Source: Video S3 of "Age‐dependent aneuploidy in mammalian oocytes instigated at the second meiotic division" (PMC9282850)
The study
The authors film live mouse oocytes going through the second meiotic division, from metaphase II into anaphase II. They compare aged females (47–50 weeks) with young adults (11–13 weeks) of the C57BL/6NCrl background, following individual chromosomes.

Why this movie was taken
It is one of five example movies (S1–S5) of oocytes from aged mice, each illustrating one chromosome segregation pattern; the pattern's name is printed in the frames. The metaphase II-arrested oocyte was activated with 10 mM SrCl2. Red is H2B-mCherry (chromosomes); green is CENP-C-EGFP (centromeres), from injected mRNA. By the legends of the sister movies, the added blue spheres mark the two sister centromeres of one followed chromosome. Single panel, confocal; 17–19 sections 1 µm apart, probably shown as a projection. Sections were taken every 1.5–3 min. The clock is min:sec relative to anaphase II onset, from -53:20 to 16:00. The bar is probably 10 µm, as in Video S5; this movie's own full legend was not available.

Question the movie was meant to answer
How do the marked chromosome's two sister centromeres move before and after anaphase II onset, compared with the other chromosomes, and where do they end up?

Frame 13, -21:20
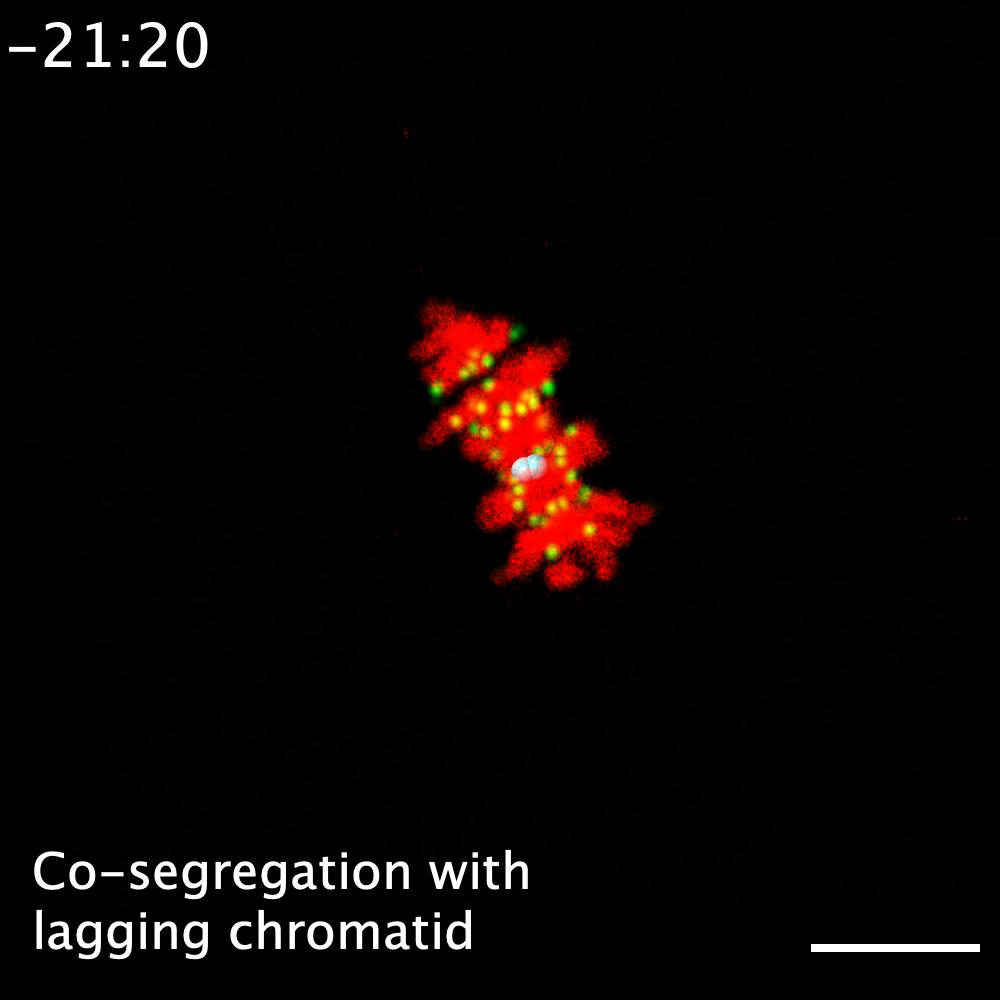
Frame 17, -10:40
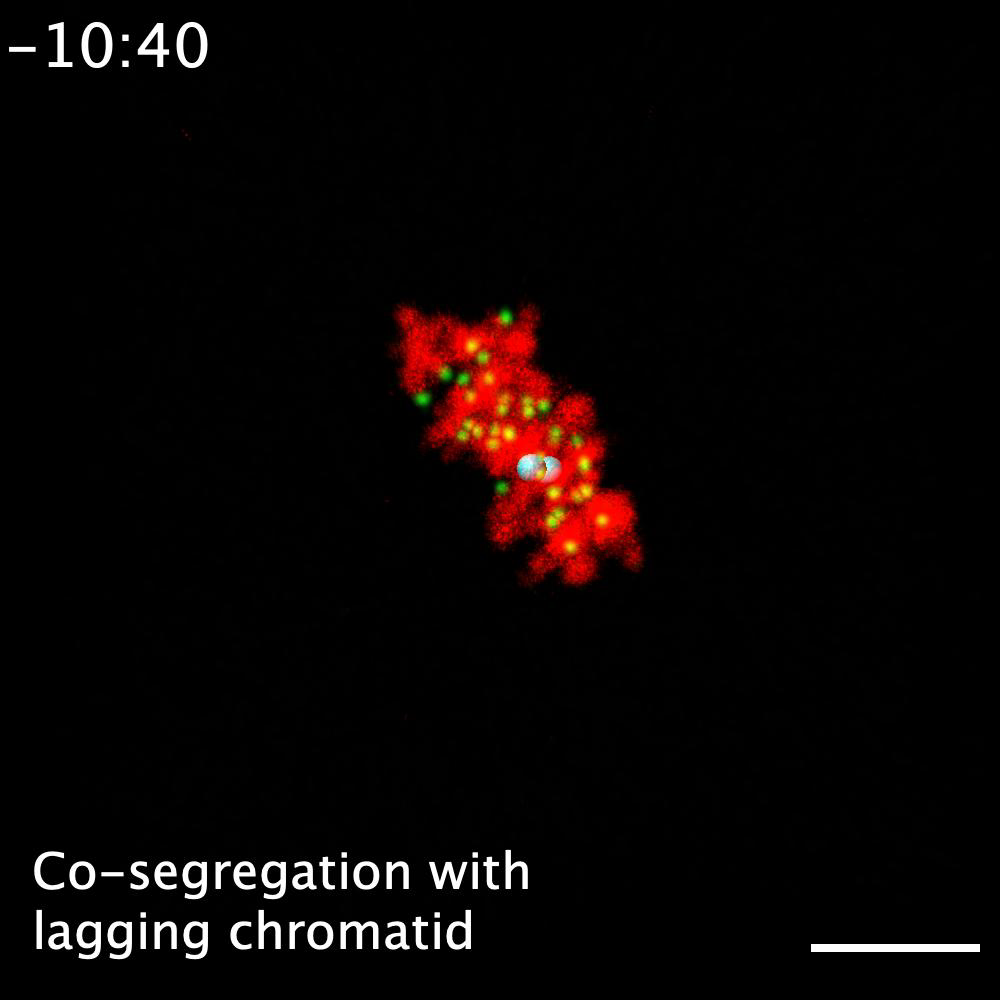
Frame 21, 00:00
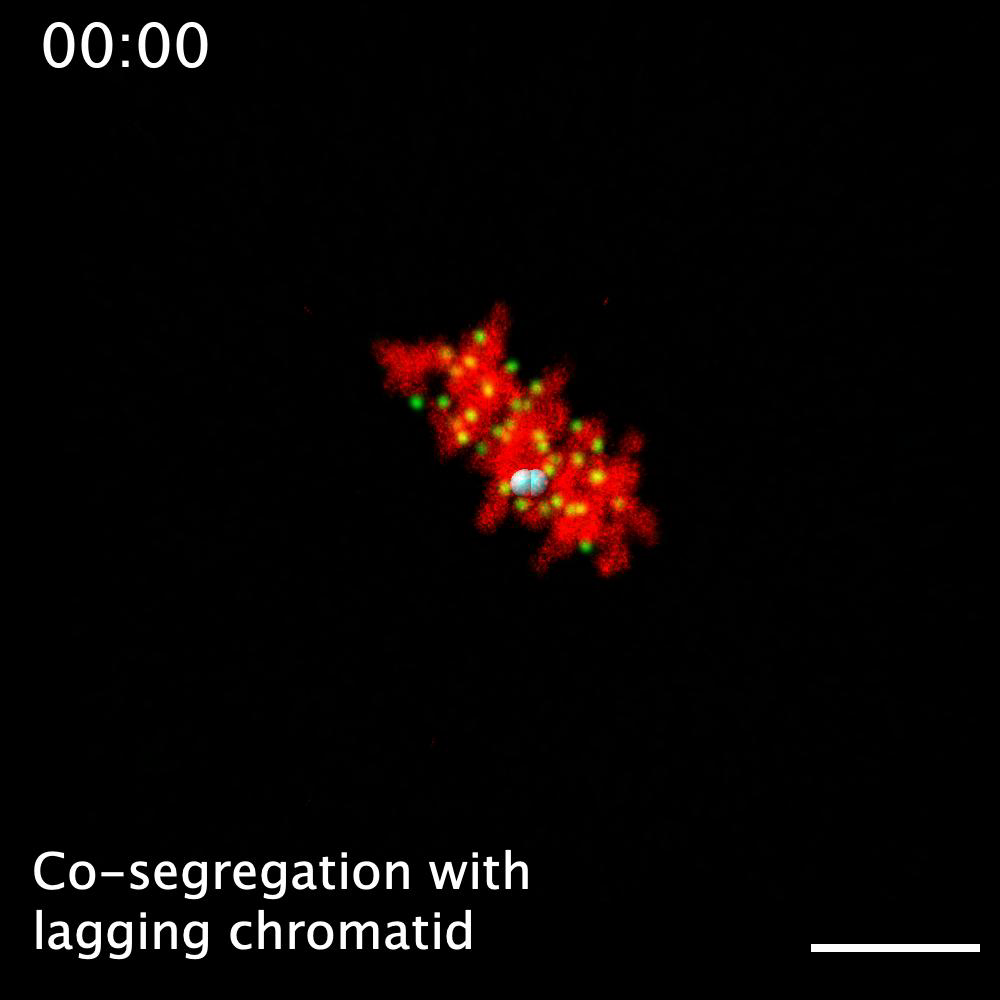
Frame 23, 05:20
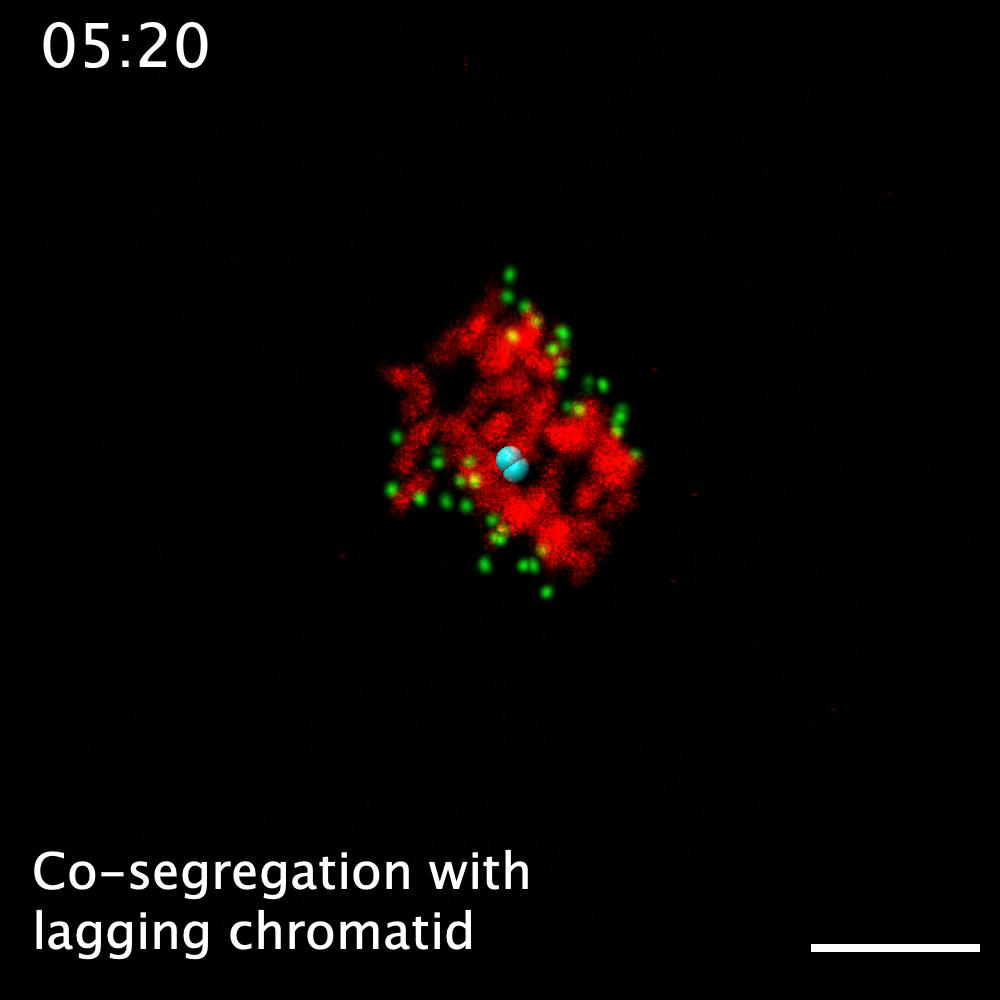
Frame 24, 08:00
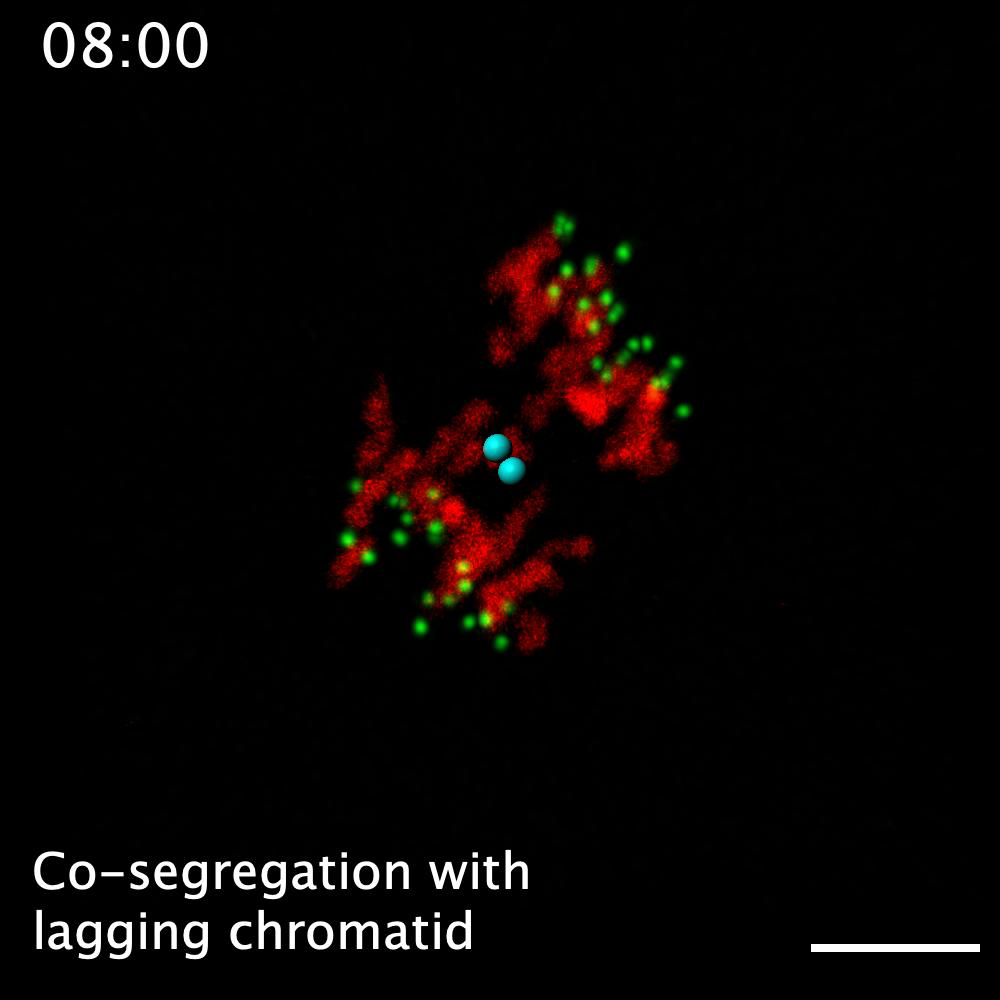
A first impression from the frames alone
Two apparently single CENP-C spots face each other across the plate far wider than normal sisters, draw apart and come back before anaphase: candidate prematurely separated sisters in an unmarked chromosome. Seen: from -21:20 one CENP-C spot sits at each face of the plate's loose end, on or just outside the H2B mass, on a line roughly parallel to the presumed spindle axis. Their projected gap goes from about 6 µm (-21:20) to about 8 (-18:40), 8.5 (-16:00) and 9 (-13:20), then back to about 7 (-10:40) and 5.5-6 (00:00), if the bar is 10 µm. By 02:40 they belong to opposite rows. Most opposing spots are only 2-3 µm apart. Neither shows an obvious close partner, as an uncongressed pair usually would. Known: cohesin falls with maternal age and sisters can separate early. Inferred: these may be sisters already apart in metaphase II, held on the spindle and returning toward the equator before anaphase. If so, the oocyte contains a second defect, and loose sisters can still go to opposite poles while a tightly paired chromosome fails. Two unrelated off-centre chromosomes remain possible, and spot identity between 2:40 intervals is my reading.

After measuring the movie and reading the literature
Two off-centre chromosomes, probably not a split pair
In this one mouse egg, two centromere dots that look like one chromosome pulled apart before division are more likely the outer halves of two ordinary chromosomes on opposite sides of the plate, because at least one dot moves together with a nearer partner just as true sister centromeres do.

First, what could not be done: the test that would settle this, tracking every centromere in 3D, needs the raw stack. Everything here is one spot pair in one oocyte, in projection.

In metaphase II each mouse chromosome is two sister chromatids whose centromeres are pulled toward opposite poles. The first reader saw two CENP-C spots on opposite faces of one plate end and suggested sisters that had come apart early.

The wide gap is real. By the printed bar it grows from 5.7 um (f13) to 9.5 um (f16) and falls to 5.5 um at anaphase onset.

The claim that neither spot has a partner is not right. In 8 of 8 frames the upper-right spot has a companion at about 2.6 um and the lower-left one at about 2.3 um. Nearness alone proves little, since 28 of 29 tracked spots have such a neighbour. Motion says more. Known, marked sisters shift relative to each other by 0.36-0.42 um per frame in 3 of 3 movies. The upper-right spot and its companion shift by 0.41 um, the lowest of 28 candidates, while none of 118 pairs at 5.5-9 um comes that low. The two margin spots shift by 1.36 um. If that companion is the sister, the far spot cannot be. The lower-left pair is weaker: 0.73 um from f14, where a more distant spot scores lower, and 0.51 um, the lowest, from f16.

In 25 of 36 tracking settings each close pair splits to opposite sets; 8 lose one companion, and 3 contradict the other. A first coarse run swapped both companions.

The best reading, at about 85%, is two ordinary chromosomes displaced to opposite sides of the equator, which recentre: their midpoints approach from 6.8 to 2.6 um. The bar probably overstates distance about 1.5-fold, judging by Video S1 against Fig. S3A. Corrected, each lies about 2.2 um off a midplane, within the published 2.3 +/- 0.5 um. Sister identity is inferred; what moves the chromosomes is untested.

In what I read of the source paper these spots are not mentioned. Fig. 2b counts 19 + 19 chromatids plus the laggard. Fig. S2Q shows no normal chromosome in aberrant oocytes above about 3 um. Fig. S3B does plot one at about 4.9 um in a normally segregating oocyte.

The nearest opened paper, PMC6680117, gives the same plate geometry in young oocytes. Early separation in aged eggs and realignment of loose chromatids after Rec8 loss are also in print. Nothing new remains.

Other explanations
1) R and L are sisters separated early. For: wide, axial, opposite sets; early separation is known in aged mouse eggs. Against: R has a sister-like co-moving partner; Fig. S2Q lacks such an outlier. Loose chromatids need not co-move, so the poor R-L co-movement alone does not exclude it. About 7%.
2) R or L is a whole chromosome seen end-on (two sisters overlapped in z). For: L looks double in f12, f14, f16. Against: L stays single later, and motion between z sections could double it. About 5%.
3) Identity swaps at the margins. Against: R and L link stably, residuals mostly 0.2-0.9 and up to 1.2 um. About 2%.
4) Display artefact: no repeated frames, little green saturation. Under 1%.

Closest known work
PMC6680117 (opened by keyword) is nearest: same lab, young oocytes, all centromeres tracked in 3D; metaphase II chromosomes lie up to 1.9 +/- 0.6 um off the equator with sister gaps of 1.7 +/- 0.2 um. Same as the best reading; only mouse age differs. Nothing is left as new.
PMC9858517 (opened by keyword): 10 of 26 control eggs from aged mice had at least two prematurely separated chromatids (fixed); after partial Rec8 loss, dispersed chromatids often realigned (live). This is the first reader's idea, in induced form.
PMC5454377 (opened by keyword): early sister separation in 63% of old versus 8% of young MF1 oocytes, on monastrol spreads.
PMC12618256, PMC5347135: search abstracts only.

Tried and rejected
The coarse detector/linker swapped C_R and C_L; images showed it had merged doublets at f18-f20, so I re-detected and varied 36 settings. Displacement correlations (R with C_R 0.88/0.92, L with C_L 0.60/0.86, R with L -0.38/0.03) are not used as main evidence, because companions were chosen by nearness; replaced by the control against all tracked spots and known sisters. Presence of an axial neighbour was dropped as evidence (28 of 29 spots have one). Spot intensity as a one-or-two-centromere test was dropped: R varies 127-215 in the same units. Fig. 2b was not used for scale because its clock and possibly its zoom differ. The earlier draft's count of 23 of 36 was a miscount; it is 25 full, 8 with C_R lost, 3 contrary.

